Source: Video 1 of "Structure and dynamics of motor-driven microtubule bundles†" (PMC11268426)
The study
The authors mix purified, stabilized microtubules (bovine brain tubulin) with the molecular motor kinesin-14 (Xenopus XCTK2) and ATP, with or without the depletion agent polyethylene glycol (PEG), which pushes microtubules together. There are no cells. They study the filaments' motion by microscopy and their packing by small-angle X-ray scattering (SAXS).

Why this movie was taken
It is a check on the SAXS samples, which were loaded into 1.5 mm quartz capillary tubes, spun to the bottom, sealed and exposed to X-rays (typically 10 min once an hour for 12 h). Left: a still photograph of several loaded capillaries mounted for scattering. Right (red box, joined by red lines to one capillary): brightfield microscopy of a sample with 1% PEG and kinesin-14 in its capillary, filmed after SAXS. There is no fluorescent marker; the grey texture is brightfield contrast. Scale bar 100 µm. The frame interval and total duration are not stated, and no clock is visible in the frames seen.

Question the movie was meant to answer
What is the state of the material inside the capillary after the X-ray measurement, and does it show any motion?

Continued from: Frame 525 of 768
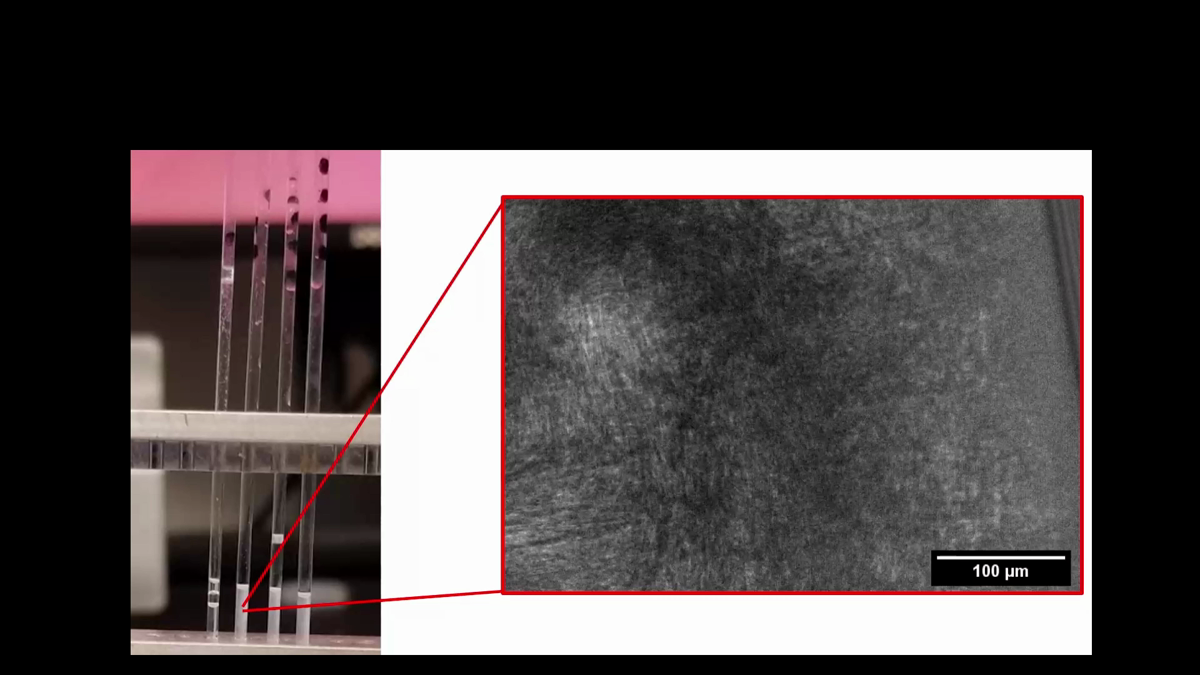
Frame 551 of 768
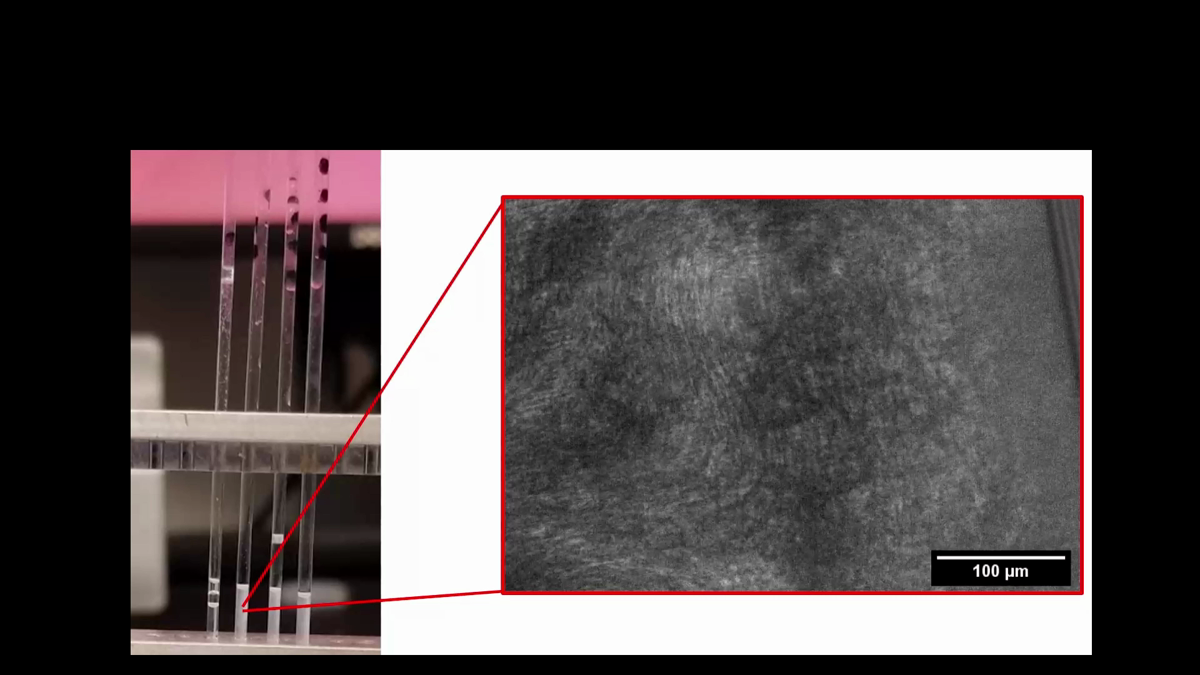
The network carries an aligned domain toward the wall while bending the material behind it. The bright domain moves roughly 75 µm wallward and 30 µm up the tube at a steady pace, and its bundles stay lengthwise throughout. Most of the view streams wallward by a similar distance. Coherent movement with preserved alignment fits connected material being carried, rather than layers simply exchanging in focus.

Behind it, lengthwise and crosswise bundles first mix. By the end, a smooth curve bulging toward the wall joins the lengthwise domain to the crosswise fan lower down, wrapping around a newly dark patch. This is the bend expected if kinesin-14 extends bundles until they buckle, with crosslinks and PEG attraction holding neighbours together; a swirling bulk flow could make the same shape. Fine texture persists in the dark patch, so it is probably tilted or out-of-focus bundles rather than a hole.

Beside the wall, lengthwise streaks sharpen briefly and fade, leaving a smooth strip again, so material there probably comes and goes, in position or in depth.

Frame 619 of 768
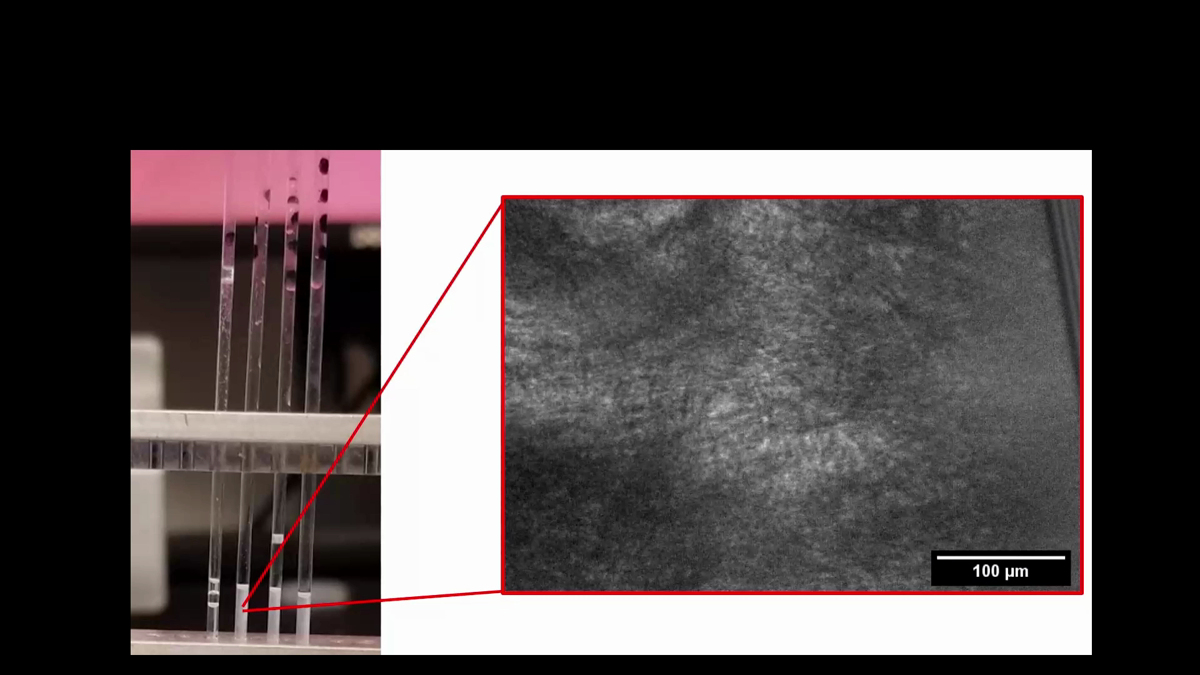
The network streams so strongly toward the wall that most of the material in the interior is exchanged for new, mainly crosswise bundles. Bundles travel roughly 200 to 350 µm wallward, and the stream splays: near the upper wall it bends up the tube, while in the lower interior it drifts down. The bright lengthwise domain moves about 100 µm wallward and slightly up the tube in the first half, then fades near the top. Behind it, streaks run oblique, then shallow, and finish mostly crosswise across the interior. With this much transport, a bend carried through the view explains the intermediate angles at least as well as rotation in place, and the weak, overlapping order at several points means depth changes contribute.

Kinesin-14 probably drives the transport, with crosslinks and PEG attraction letting neighbours follow, though bulk flow could carry the bend too. Material reaching the wall does not pile up there, so it probably turns up, down or out of focus along the curved glass.

Late on, a bright domain forms among crosswise bundles in the middle while a dark region persists farther inside. No tear opens. The smooth strip beside the wall remains, so this wallward transport does not lastingly refill it.

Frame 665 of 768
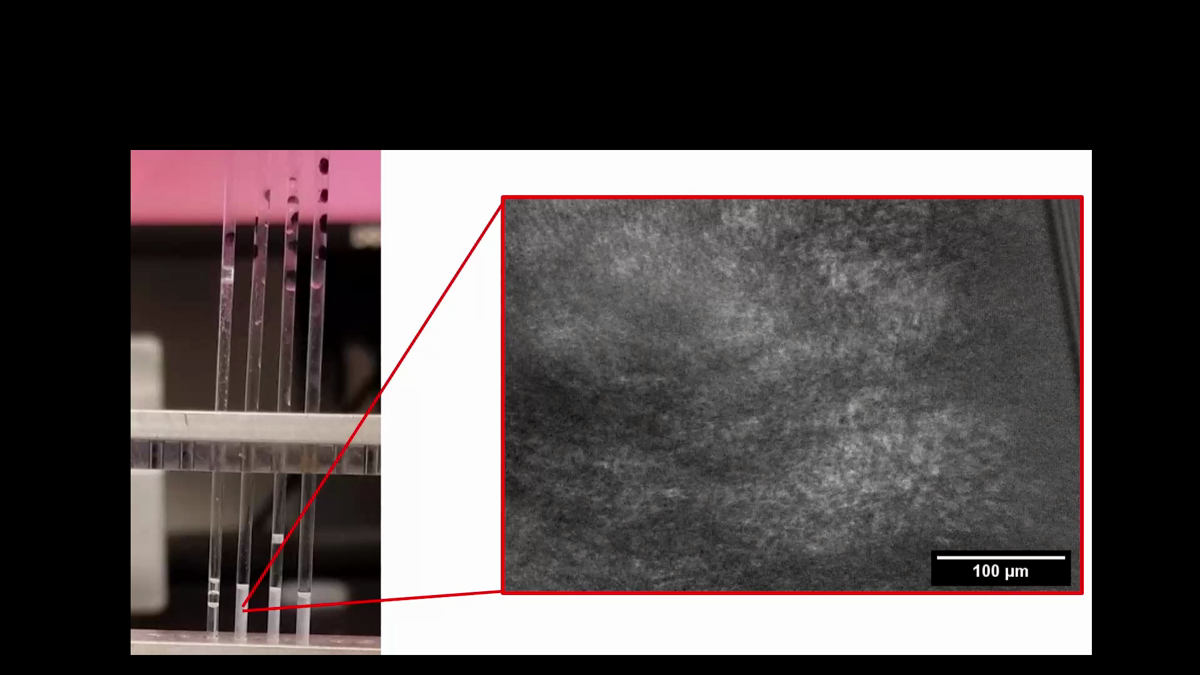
The network stretches its crosswise domain toward the wall, while a second domain sweeps down into view from up the tube. The bright crosswise domain first lengthens across the interior, with its wallward end fanning downward toward the glass. It then fades on its inner side, leaving a patch of mixed texture roughly 90 µm nearer the wall. Extension along the bundles' own direction is what motor-driven elongation would produce, though bulk flow could carry them the same way.

The upper bright domain starts with curved bundles, travels about 110 µm wallward and 90 µm down the tube, and ends diffuse with steep streaks. Nearer the upper wall, bundles instead drift up the tube by a few tens of micrometres. Such opposed local movements argue against uniform drift and would shear the material between them. The darker region of the far interior grows toward the upper domain in the second half, but its bundles do not rise with that edge, so the spread is probably a change in depth or tilt. Crosswise bundles persist in and below the darker region, and no tear opens.

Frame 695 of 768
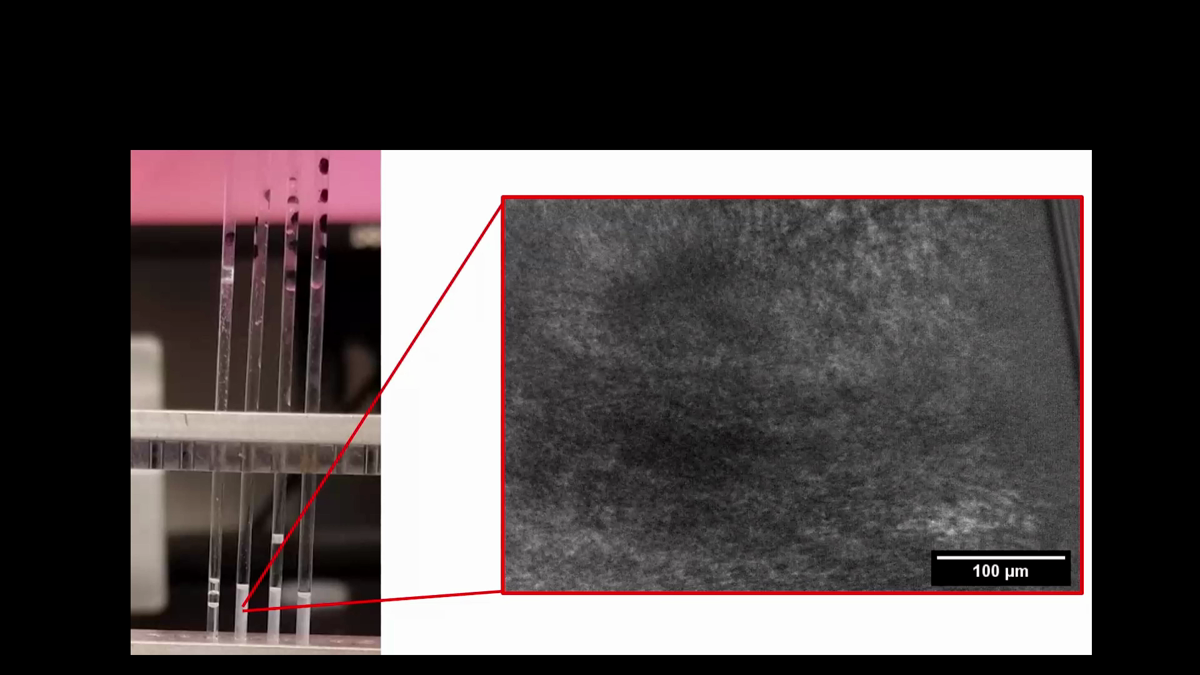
The network drives a crosswise domain toward the wall and down the tube while darker material extends behind it. The lower bright domain travels roughly 80 µm obliquely and shrinks to a narrow patch of shallow, nearly parallel streaks. From the far interior, the dark region first reaches wallward as a tongue between the two bright domains, then broadens and settles lower down. Crosswise bundles run through and below the tongue, so it lengthens along their direction, as kinesin-14 sliding of antiparallel microtubules would produce; bulk flow toward the wall could do the same.

Up the tube, bundles nearer the wall stay steep, while the bright material deeper inside fades and a second dark patch forms there late. The steep and crosswise domains therefore move apart, but textured material still spans the space between them, so they appear to be stretched or sheared rather than torn. The bright patch's shrinkage need not be compaction: tilt or a change in depth could also cause it. Its approach partly narrows the smooth strip beside the lower wall.

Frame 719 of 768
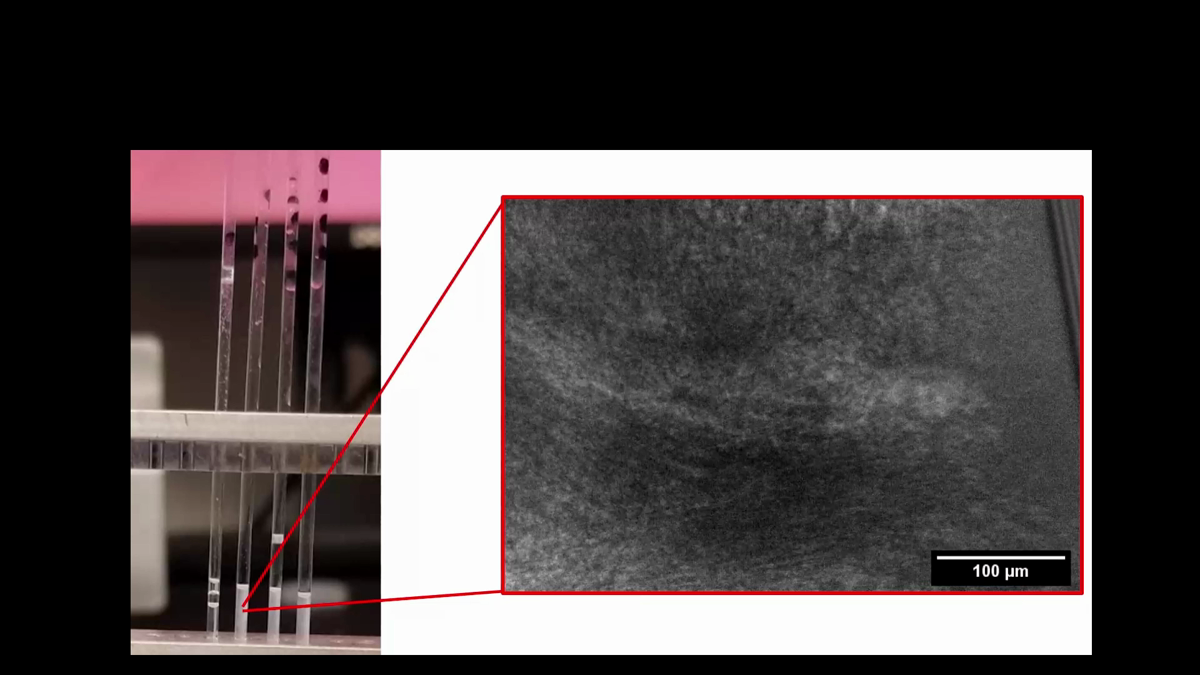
The network slows to about a third of its recent pace, yet pushes a new crosswise domain toward the wall while bundles from the far interior line up behind it as a continuous curve. The lower bright patch fades beside the glass early on. A diffuse bright area in the middle then gathers crosswise streaks and advances roughly 60 µm wallward, and the dark region below it moves the same way and slightly down the tube. From about midway, an oblique band enters from the far interior and bends into this domain, so by the end a shallow arc of bundles seems to link the two.

Elongation and advance along the bundles' own direction fit motor-driven extension, with crosslinks and PEG attraction pulling neighbours along, but a wallward bulk flow could also align and carry them. The slowing could mean weaker driving, or only that the current has turned out of the plane; a slow spell earlier was followed by recovery. Up the tube, short steep streaks persist in darkening material, meeting the crosswise domain at a large angle. This junction could be strongly sheared, or partly an overlap of layers. The smooth strip beside the wall remains, and no tear opens.

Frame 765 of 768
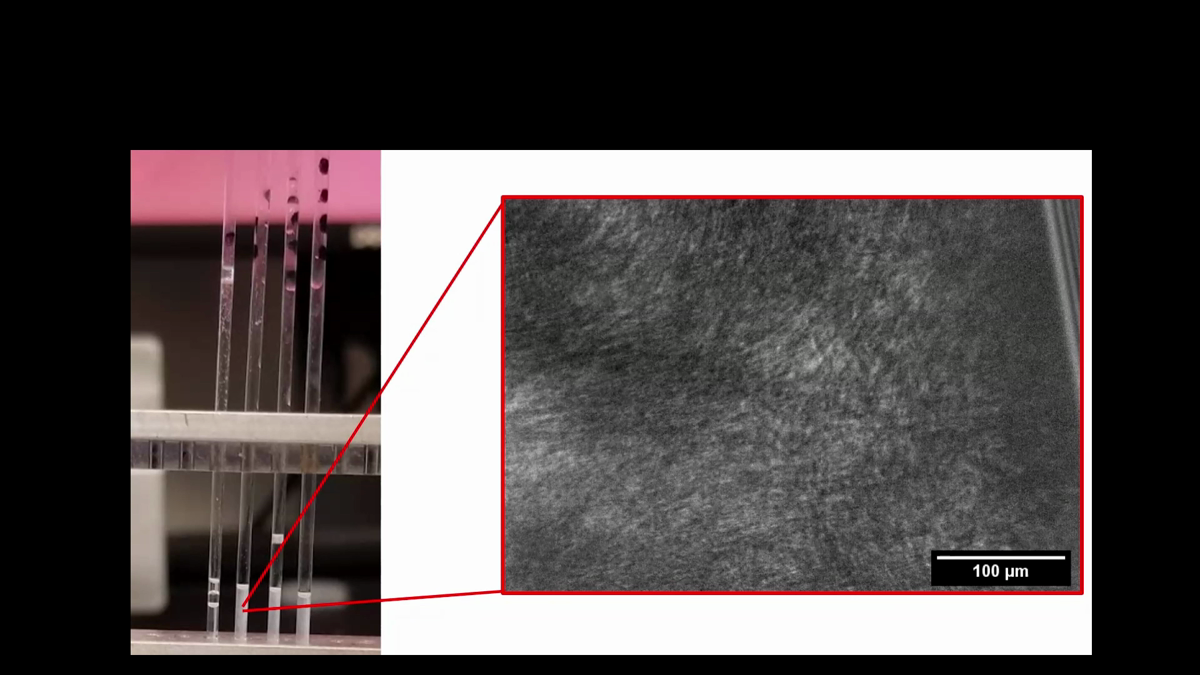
The network shows no new behaviour here, because the recording starts over just after the last interval. The shallow crosswise arc vanishes from one image to the next, and the opening arrangement returns exactly: lengthwise bundles up the tube, more oblique ones below, and a bright wall edge. The same early drift and tilting toward oblique angles then replay. The network's last recorded state is therefore the arc at frame 719: a fibrous mass without a visible tear, still moving toward the wall though more slowly.

The final frames repeat a single still image, so the motionless bundles at the end say nothing about whether kinesin-14 has stopped or run out of ATP.

The case for activity rests on the transport, bending and changes of flow direction before the restart. Those fit a motor-driven, PEG-packed network that stayed mobile after X-ray exposure. In related kinesin-1 networks, bundles whose motors were switched off showed no measurable movement over 10 min (PMC10165807), but this sample has no ATP-free control of its own, so motor activity remains an inference.

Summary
Stabilized microtubules form a dense, connected, fibrous network, held together by kinesin-14 crosslinks and PEG attraction. From other work, kinesin-14 uses ATP to slide antiparallel microtubules while locking parallel ones (PMC7244531, for Ncd), which should extend bundles until they bend and shear their neighbours. Motion in this movie fits that, though motor activity is inferred.

Times are frame numbers, as no clock is given. By 99 interior bundles had drifted about 100 µm up the tube and turned from lengthwise to crosswise, while the capillary wall stayed put. Flow then strengthened: about 150 µm up the tube by 169 and 200 µm more by 239, swinging toward the wall by 325. It slowed to about a fifth of its peak pace around 391–450, when material first moved down the tube. A second wallward surge followed, strongest from about 541 to 619, with near-wall and interior regions moving opposite ways along the tube. It had slowed again by 719. Lengthwise and crosswise order replaced each other throughout, through bends, domains carried through the view and probably layers changing depth. No lasting tear appeared. At 721 the footage restarts, replays the opening and ends on a still image, so 719 is the last new state.

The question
After X-ray measurement, the material in view is a continuous, fibrous, locally aligned microtubule network, and it moves. The movie answers both points clearly: frames 1, 289, 429 and 619 show fibrous texture in changing arrangements, and the intervals to 169, 239, 325, 551 and 619 show transport, with bending clearest around 239 and 551.

It only partly answers why the material moves. Two surges, changing direction and opposed local movements argue against settling or stage drift and favour active kinesin-14; related networks with their motors switched off stand still (PMC10165807). But there is no ATP-free control or pre-exposure movie, and a circulating bulk flow could share some features. The wall's edge changes slowly from bright to dark without moving, so focus probably drifts until about 480. This weakens readings based on layers or brightness, but not the transport, which continues afterwards. Without a time scale, speed is known only in relative terms, and the small field cannot show whether the whole sample is equally intact or active.

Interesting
1. Alignment never lasts: crosswise and lengthwise order alternate, sometimes through arches (239, 551). This could be a bend instability of extending bundles. Companion movies show bundles with 1% PEG extending while bleached lines stay single, unlike the splitting lines without PEG, so extension here may not need visible counter-sliding. I am moderately sure of the bending, less of its cause. Volumetric imaging with sparse labelled microtubules, with and without ATP, would separate bending from layers changing depth.

2. Flow comes in surges and, from about 190 on, heads almost always toward the wall (strongest to 325 and 619), yet material does not pile up there. A circulation rolling out of the focal plane along the curved glass would explain this, driven by motors or by some residual flow. I am confident of the movement, unsure of its origin. Tracer beads in depth, across motor doses, PEG levels and tube widths, would test it; passive flow should persist without ATP.

3. A smooth strip beside the wall widens (429), partly regains texture (525) and returns (551). It could be a microtubule-poor layer that lets the network slip, or simply out-of-focus material, which the changing wall edge makes more likely. My confidence is low. Fluorescent tubulin, confocal sections and differently coated glass would distinguish these.

